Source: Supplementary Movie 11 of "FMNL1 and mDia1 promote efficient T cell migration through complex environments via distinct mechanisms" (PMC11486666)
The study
The authors compare activated mouse T cells that are wild-type (WT) or lack one of two actin-polymerizing formins, FMNL1 or mDia1, in several 2D and 3D environments, with and without cytoskeletal drugs.

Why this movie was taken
It is the drug-treated, high-density condition of a microtubule experiment; companion movies show DMSO vehicle and low-density collagen. The three genotypes were labelled with different cell dyes (CFSE, CTV or CTFR), mixed, and embedded in one 2.0 mg/mL collagen gel with 100 ng/mL CXCL10 (a chemokine) and 2.5 µM nocodazole, which destabilizes microtubules. Per the caption, WT is red, FMNL1 KO green and mDia1 KO cyan. The dyes only mark cell identity; the collagen is not labelled. Single panel, time-lapse confocal, apparently a maximum projection of a Z-stack (3 µm steps), one stack about every 30 s; printed clock (min:s) runs 0:00 to 24:57. Lines show each tracked cell's path over the prior 10 min. Scale bar 50 µm.

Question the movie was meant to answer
How do T cells of each genotype move through dense collagen when microtubules are destabilized, and do the genotypes differ?

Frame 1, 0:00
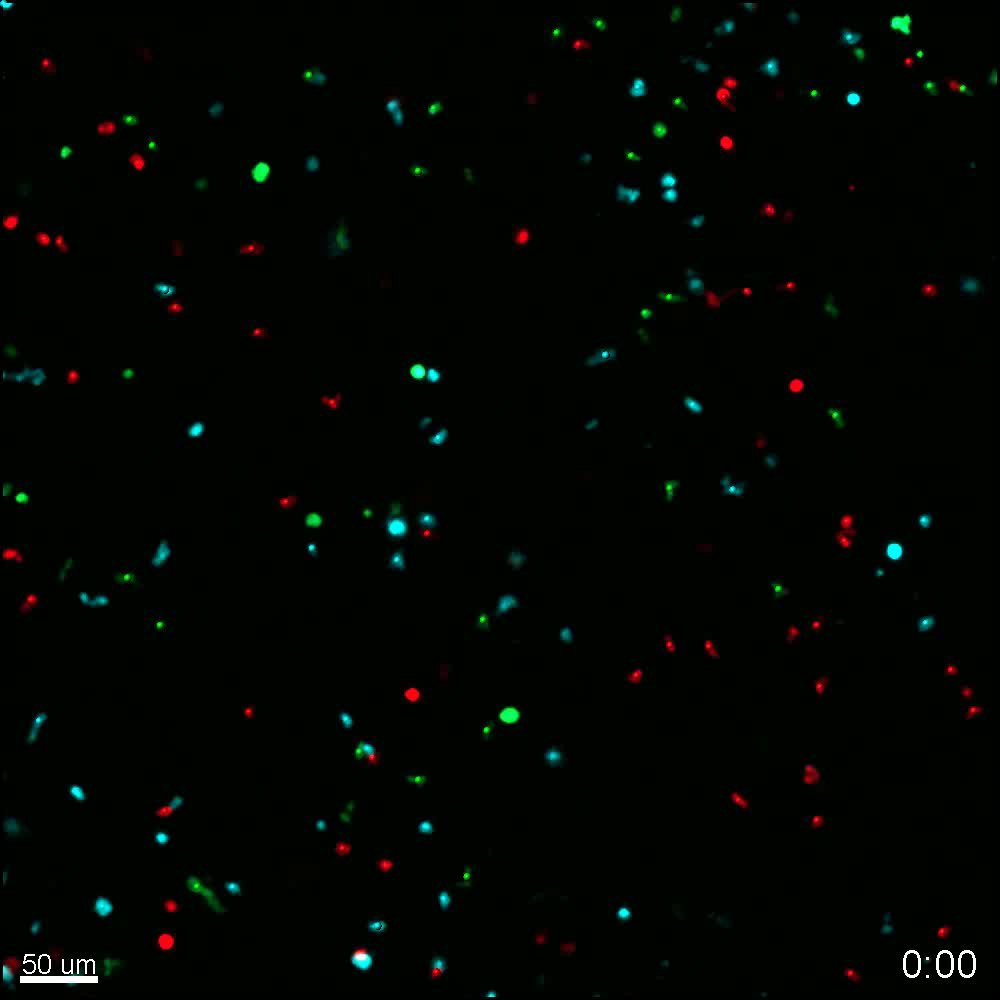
The system is activated mouse T cells crawling through a dense three-dimensional collagen mesh. T cells normally move this way as amoeboid cells: actin polymerization extends the front, myosin II contraction pulls in the rear, and the large, stiff nucleus must be squeezed through pores. FMNL1 and mDia1 both build unbranched actin filaments, but may supply them at different places or for different steps. CXCL10, acting through CXCR3, stimulates motility; mixed into the gel, it probably gives no lasting direction.

Nocodazole tests what microtubules contribute. In T cells on flat ICAM-1 it activates RhoA and makes cells turn often without slowing them [PMC2808253], probably in part by releasing GEF-H1; RhoA also activates mDia1, so the mutants could respond differently. In dendritic cells, microtubules help branched cells coordinate retraction of competing protrusions [PMC7265309].

At this first time point, all three genotypes are intermingled, so they share the same gel and drug. Their shapes are already mixed: some cells are round, while others are elongated or lobed, including an FMNL1 KO cell with a long extension and a branched mDia1 KO cell. One WT lobe is joined by a thin strand to a tracked WT body about 20 µm away; this could be one stretched cell or two neighbours, and the uniform spot drawn on each tracked cell makes that body look more compact than its dye shows. Polarization therefore persists in some cells, but without path history, migration cannot yet be judged.

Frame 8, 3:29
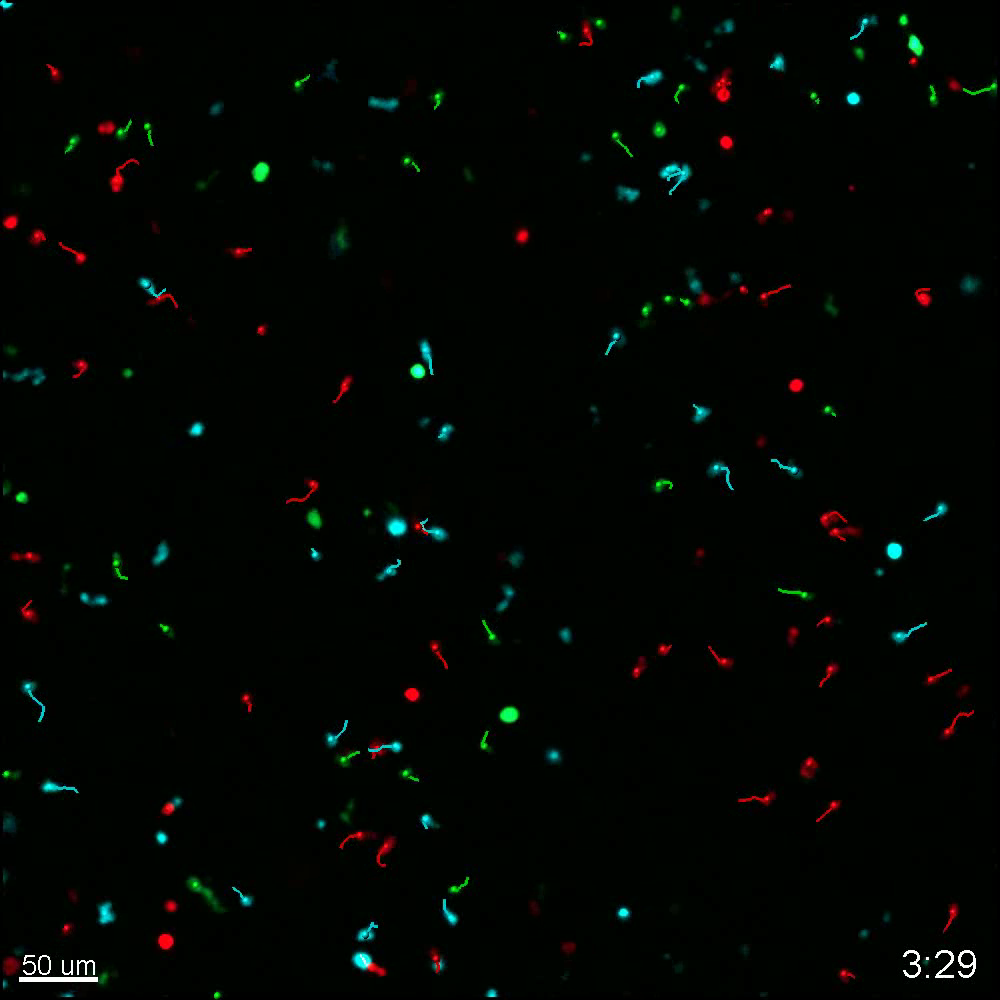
Many cells of all three genotypes crawl through dense collagen, presumably by actomyosin, so neither formin is indispensable for crawling under nocodazole. In three and a half minutes, clear movers of each genotype advance roughly 15-23 µm, about 4-7 µm/min, while the median tracked cell gains only about 8-12 µm. Neighbours head in different directions and some paths bend, as expected if CXCL10 is evenly mixed and gives no shared heading. Untracked cells and short paths preclude ranking genotypes.

Other cells stay in place. Several smooth, round cells of each genotype hardly shift, so gel drift does not explain the movement; they may be dead, or alive but hypercontracted, and nothing here distinguishes these.

The FMNL1 KO cell with the long extension keeps its shape and stays put, so the earlier reading of elongation as polarization was too generous: it may be trapped or unable to retract. The WT strand is dimmer but still runs between lobe and tracked body, which has moved only about 3 µm. One cell stretched through a narrow passage with its bulk held back, or two cells in one channel, would both look like this.

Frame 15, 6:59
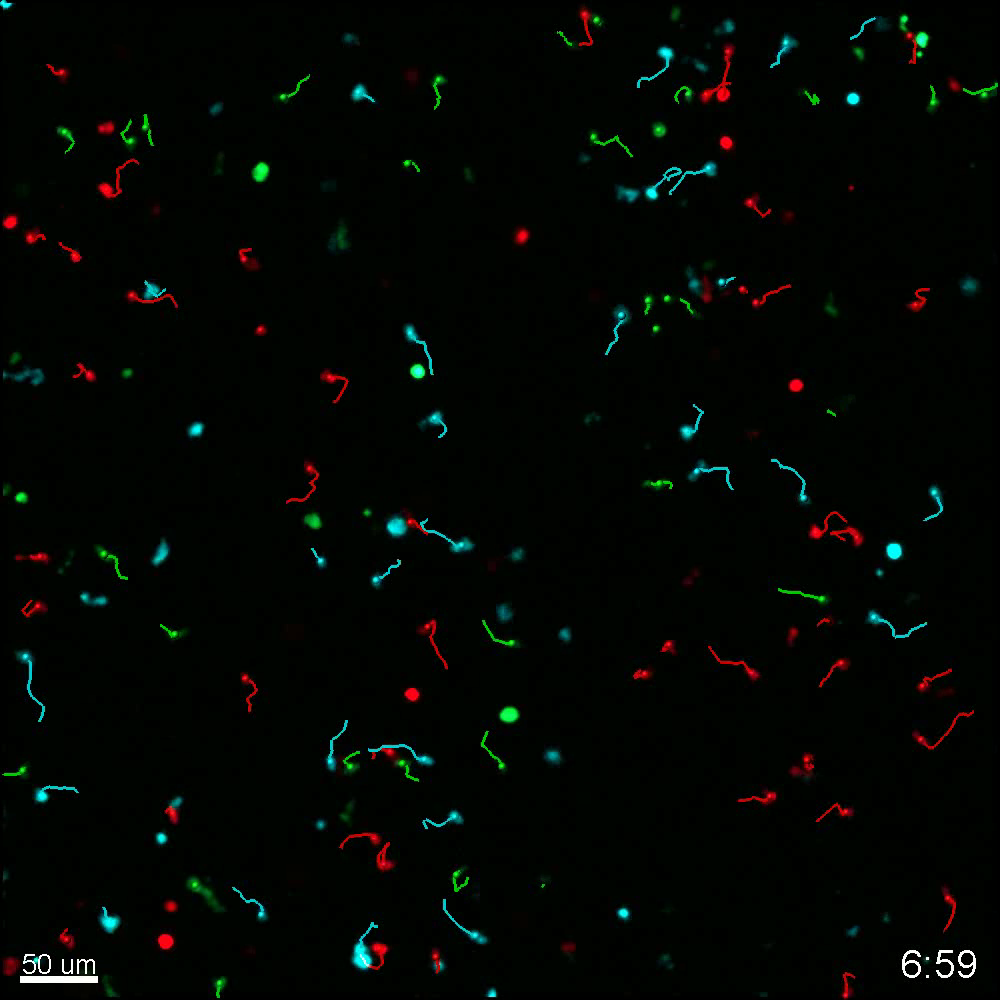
Motility is now intermittent: cells run, turn and stall, as amoeboid cells do when each step depends on finding a passable pore. Several mDia1 KO cells keep running, covering about 17-20 µm in three and a half minutes (5-6 µm/min), and one WT cell, which had been jostling beside a stationary round neighbour, breaks away from it by about 19 µm. Other WT cells turn sharply, and one that had been crawling barely advances. The clearer FMNL1 KO movers cover only about 11-16 µm. Over all tracked cells the median gain is about 13 µm for mDia1 KO, 8 µm for WT and 6.5 µm for FMNL1 KO. This hints that losing FMNL1 costs more speed than losing mDia1, which would fit earlier work in which FMNL1 polymerizes actin behind the nucleus to push it through tight gaps [PMC7308091].

Two mDia1 KO cells that had been pressed into one irregular mass crawl apart to nearly 40 µm. They were already separate bodies at the start, so their merged outline was contact or overlap, a caution against reading every branched outline as one cell's competing protrusions. The round cells and the extended FMNL1 KO cell remain in place, so immobility here outlasts the brief pauses of migrating neighbours.

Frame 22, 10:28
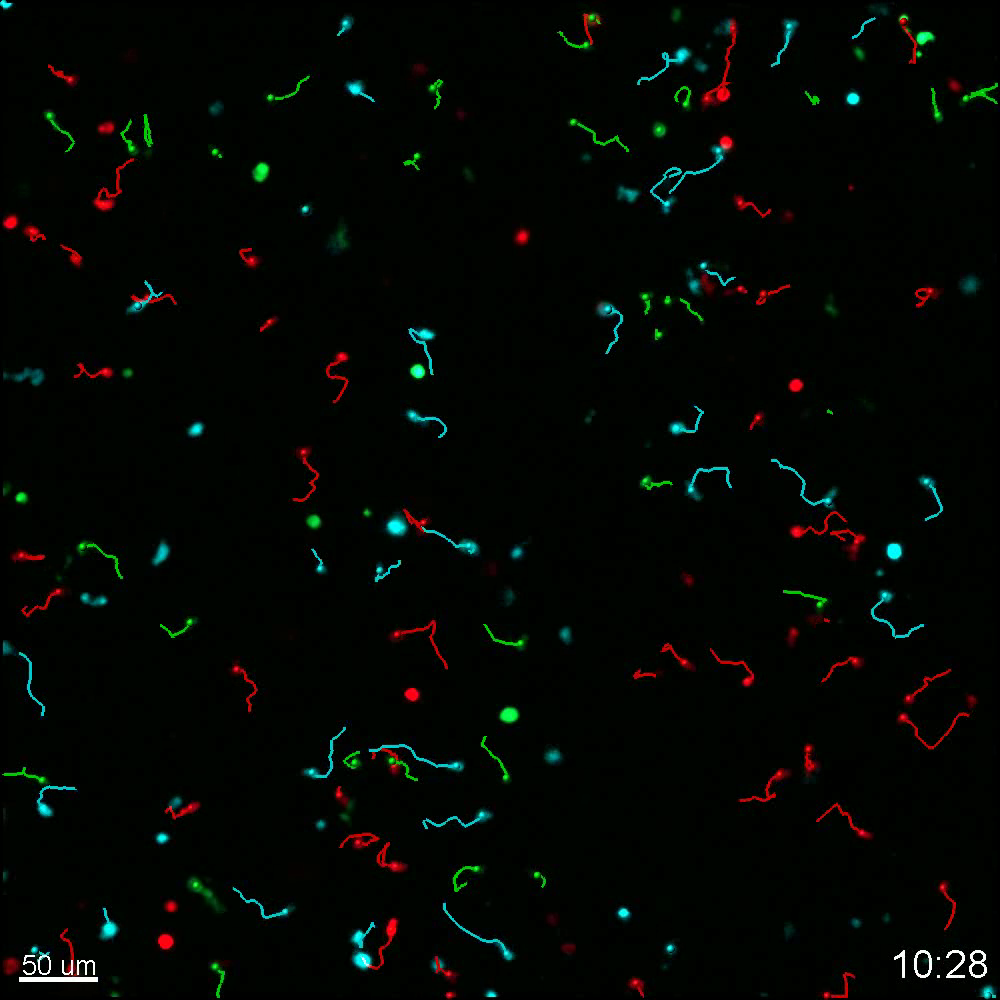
Crawling continues at much the same pace, so nocodazole-treated cells still complete repeated cycles of protrusion and rear retraction, and most now carry nearly ten minutes of path history. Turning costs them distance: one WT cell bends sharply and another follows a V-shaped course, travelling about 60 µm to end only 40-45 µm from its start. The two straightest mDia1 KO runners end more than 50 µm away, while a leading FMNL1 KO cell ends about 40 µm away.

Over this interval the clear WT and mDia1 KO movers overlap at roughly 10-23 µm. The better FMNL1 KO movers manage 13-16 µm, and one that had run straight for about 30 µm nearly stops. The earlier hint of an FMNL1 deficit therefore holds weakly, but stalls also occur in WT and mDia1 KO cells. A nucleus caught at a narrow pore could explain them, as could lost polarity; without labelled nuclei or collagen, neither is established.

Beside an mDia1 KO cluster, a WT cell elongates while moving away, so here stretching does accompany locomotion.

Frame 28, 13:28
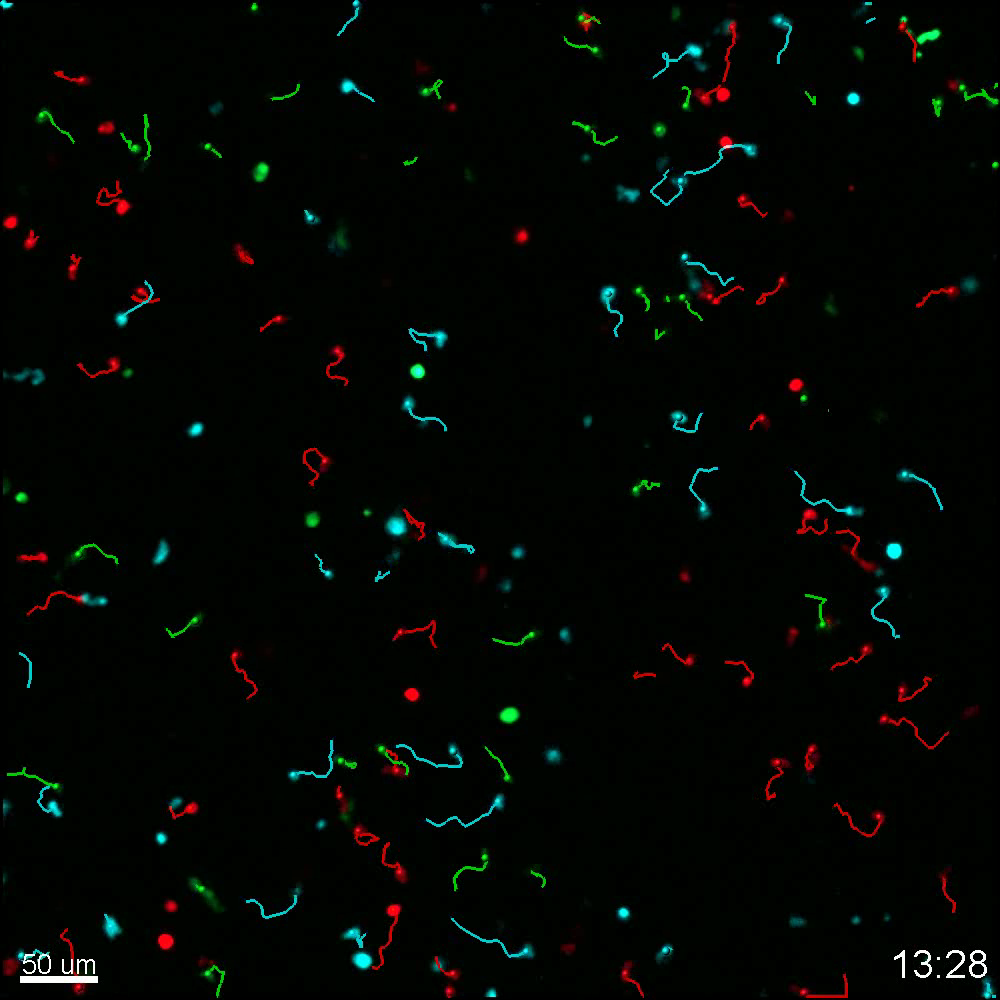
Cells keep cycling through protrusion and retraction, and several re-aim. One straight mDia1 KO runner hooks back and another doubles back roughly 15 µm. Other mDia1 KO cells continue, including one that passes a stationary round WT neighbour and advances about 20 µm; in projection it may have gone above or below. WT turns also occur, so re-aiming needs no formin defect. Most other tracks stay about as straight as before, so these reversals are individual decisions, perhaps at blocked pores, rather than a general loss of persistence.

The WT body that had sat for more than ten minutes at the end of a thin strand finally moves: it travels about 20 µm along the strand's course into the lobe at its other end. If this was one cell, its bulk, probably with the nucleus, has at last been drawn through a narrow passage; alternatively a second cell followed the same channel.

The fastest WT and mDia1 KO cells gain about 15-21 µm in three minutes, whereas many FMNL1 KO cells gain 5-11 µm, keeping the apparent deficit alive. One FMNL1 KO cell turns sharply after a straight run and covers 13 µm, so the slowing is not uniform; another barely moves.

A migrating WT cell shortens into a round body, and a bright FMNL1 KO cell reshapes almost in place: neither roundness nor immobility alone means death.

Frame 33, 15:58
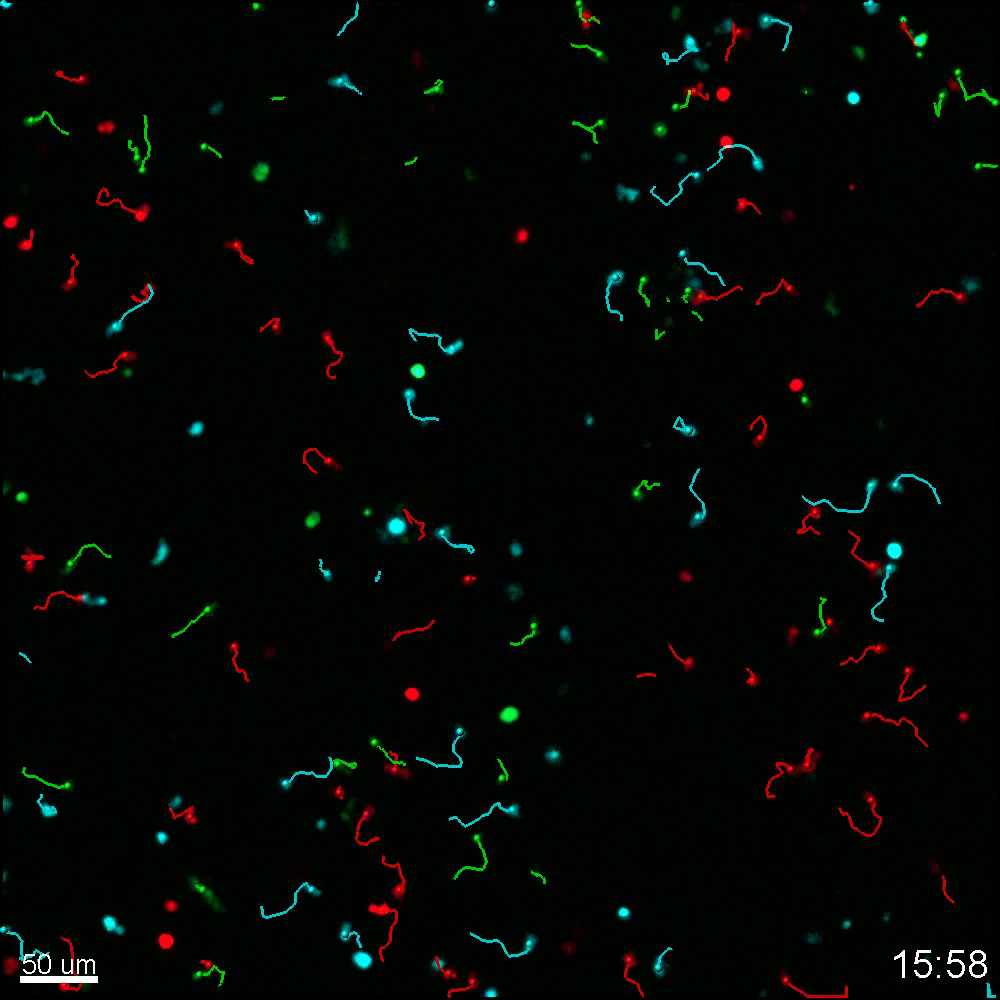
Cells are repolarizing without losing their ability to crawl. A WT cell that had rounded at the end of its path elongates again and sets off sideways, about 9 µm, so its rounding was a reversible pause, probably a contracted state between two fronts. Conversely, the bright FMNL1 KO cell draws in from an elongated to a compact body with little displacement. It can therefore still round up without FMNL1, as cortical contraction would do, even when this brings little progress.

Turning need not cost speed: one mDia1 KO runner swings sharply onto a new heading yet gains about 20 µm in two and a half minutes, the clearest run here. Most clear WT movers gain about 8-13 µm, and several also turn, one through a U-shaped path.

Many FMNL1 KO cells gain only 4-10 µm, but one advances about 13 µm, matching the better WT movers. The FMNL1 deficit is therefore narrower here and remains a tendency. The smooth round cells still do not move.

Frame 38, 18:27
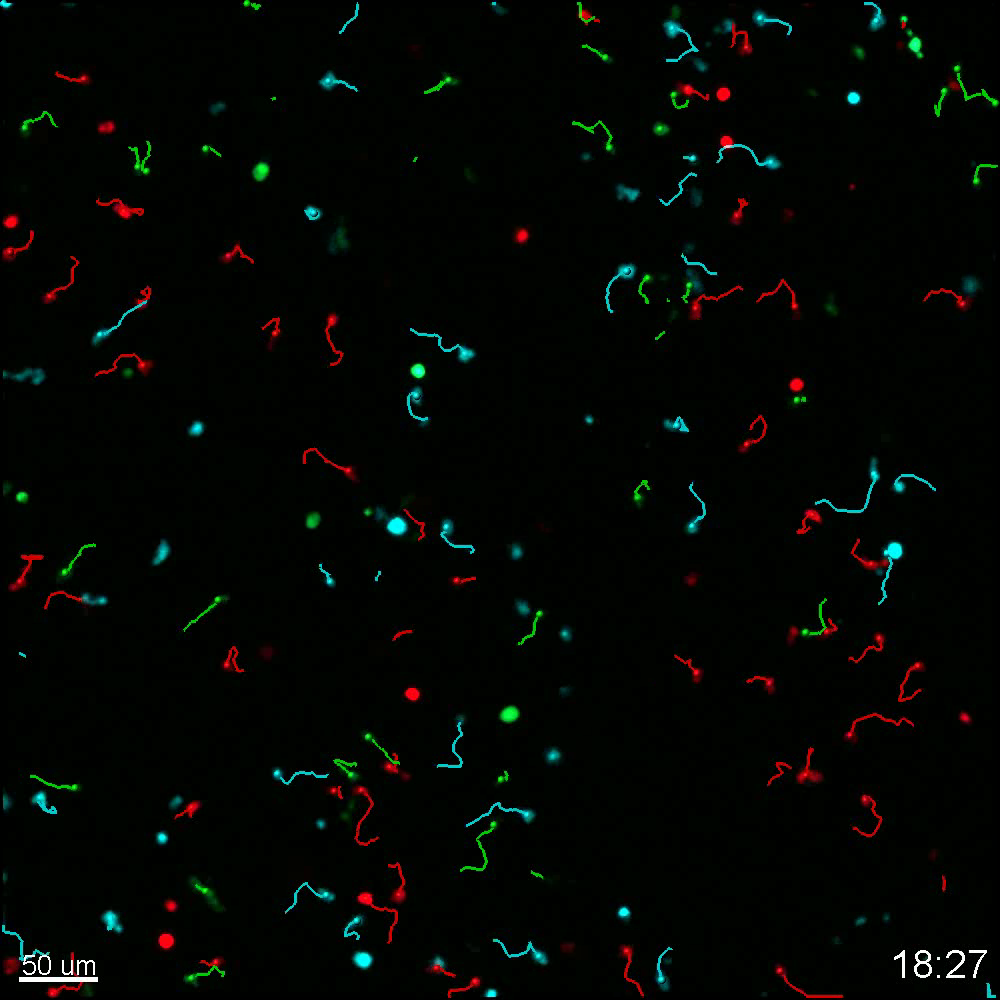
Repolarization now lets some WT cells escape local shuttling. One that had been moving back and forth within about 15 µm sets off at right angles and gains about 13 µm. Another reverses, retracing about 12 µm of its own path. Reversing along a route already passed suggests that it built a new front at its old rear, perhaps because the way ahead was blocked, although the unlabelled collagen cannot show this.

Clear WT movers gain about 10-17 µm in two and a half minutes, while most mDia1 KO movers gain 7-13 µm, and the previous interval's fastest mDia1 KO runner slows. Most FMNL1 KO cells gain less, yet one turns sharply and covers about 17 µm, level with the best WT cells. FMNL1 loss therefore does not prevent fast steps here; it makes them rarer. About a third of tracked WT cells advance more than 10 µm, against fewer than one in ten FMNL1 KO cells, and the median gains are about 7.5 and 5 µm. The mDia1 KO advantage over FMNL1 KO shrinks (medians about 7 and 5 µm) because mDia1 KO cells slow, not because FMNL1 KO cells speed up. Run-pause timing in a few dozen cells could explain part of this. The smooth round cells and the extended FMNL1 KO cell remain in place.

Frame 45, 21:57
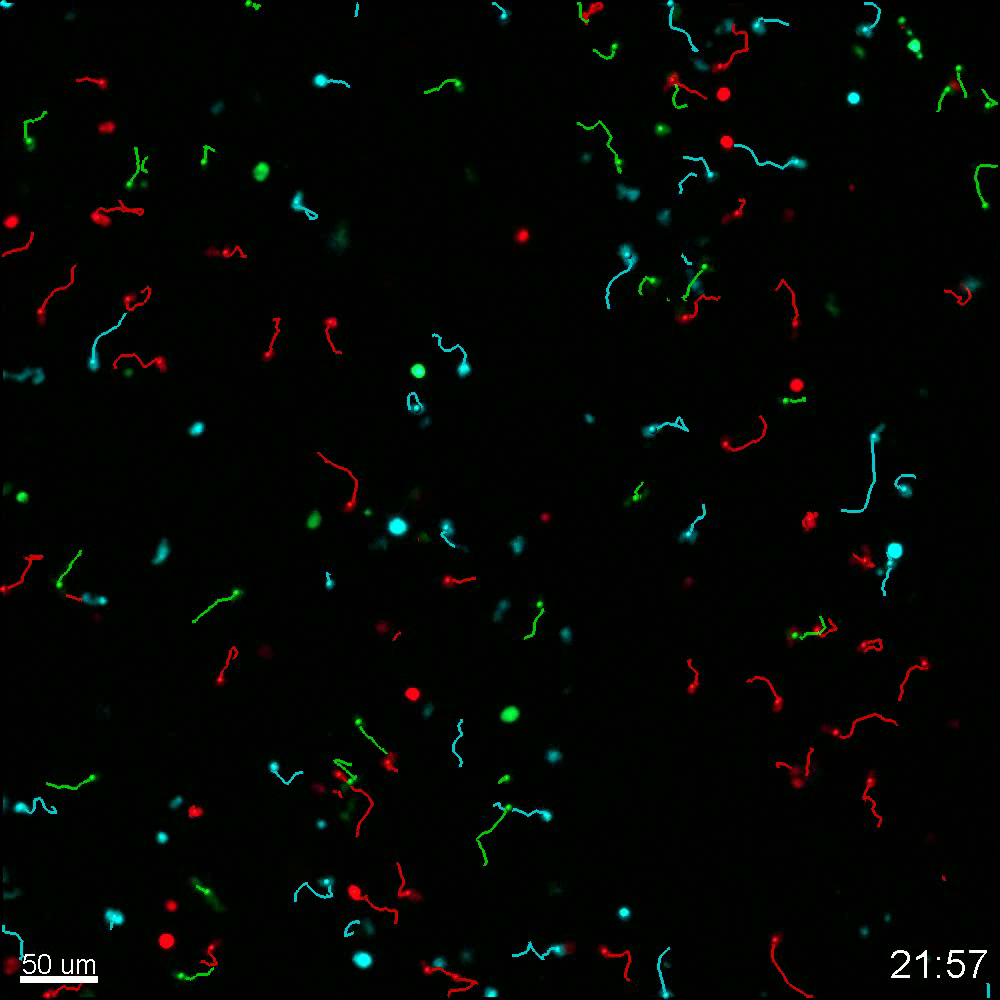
Short bursts of movement alternate with pauses in all three genotypes 3.5 minutes later. An mDia1 KO cell with an L-shaped path runs about 24 µm. Another, which had circled within about 10 µm, breaks out for about 16 µm, so local trapping without mDia1 can be temporary. A WT cell turns nearly at right angles and covers about 22 µm, while a WT neighbour hardly advances.

Another WT cell has a dim lobe roughly 10 µm ahead while its tracked centre barely moves. The front has apparently advanced without the body, perhaps because the nucleus is held at a pore or rear traction is weak; an overlapping neighbour is also possible.

Most clear WT movers gain 9-22 µm and mDia1 KO cells range from about 5 to 24 µm. FMNL1 KO movers gain 6-16 µm, lacking the longest runs but overlapping the rest. Half of tracked WT cells advance more than 10 µm, against about a quarter of FMNL1 KO cells. Any FMNL1 deficit thus looks like fewer long runs rather than failure to crawl. The smooth round cells remain fixed.

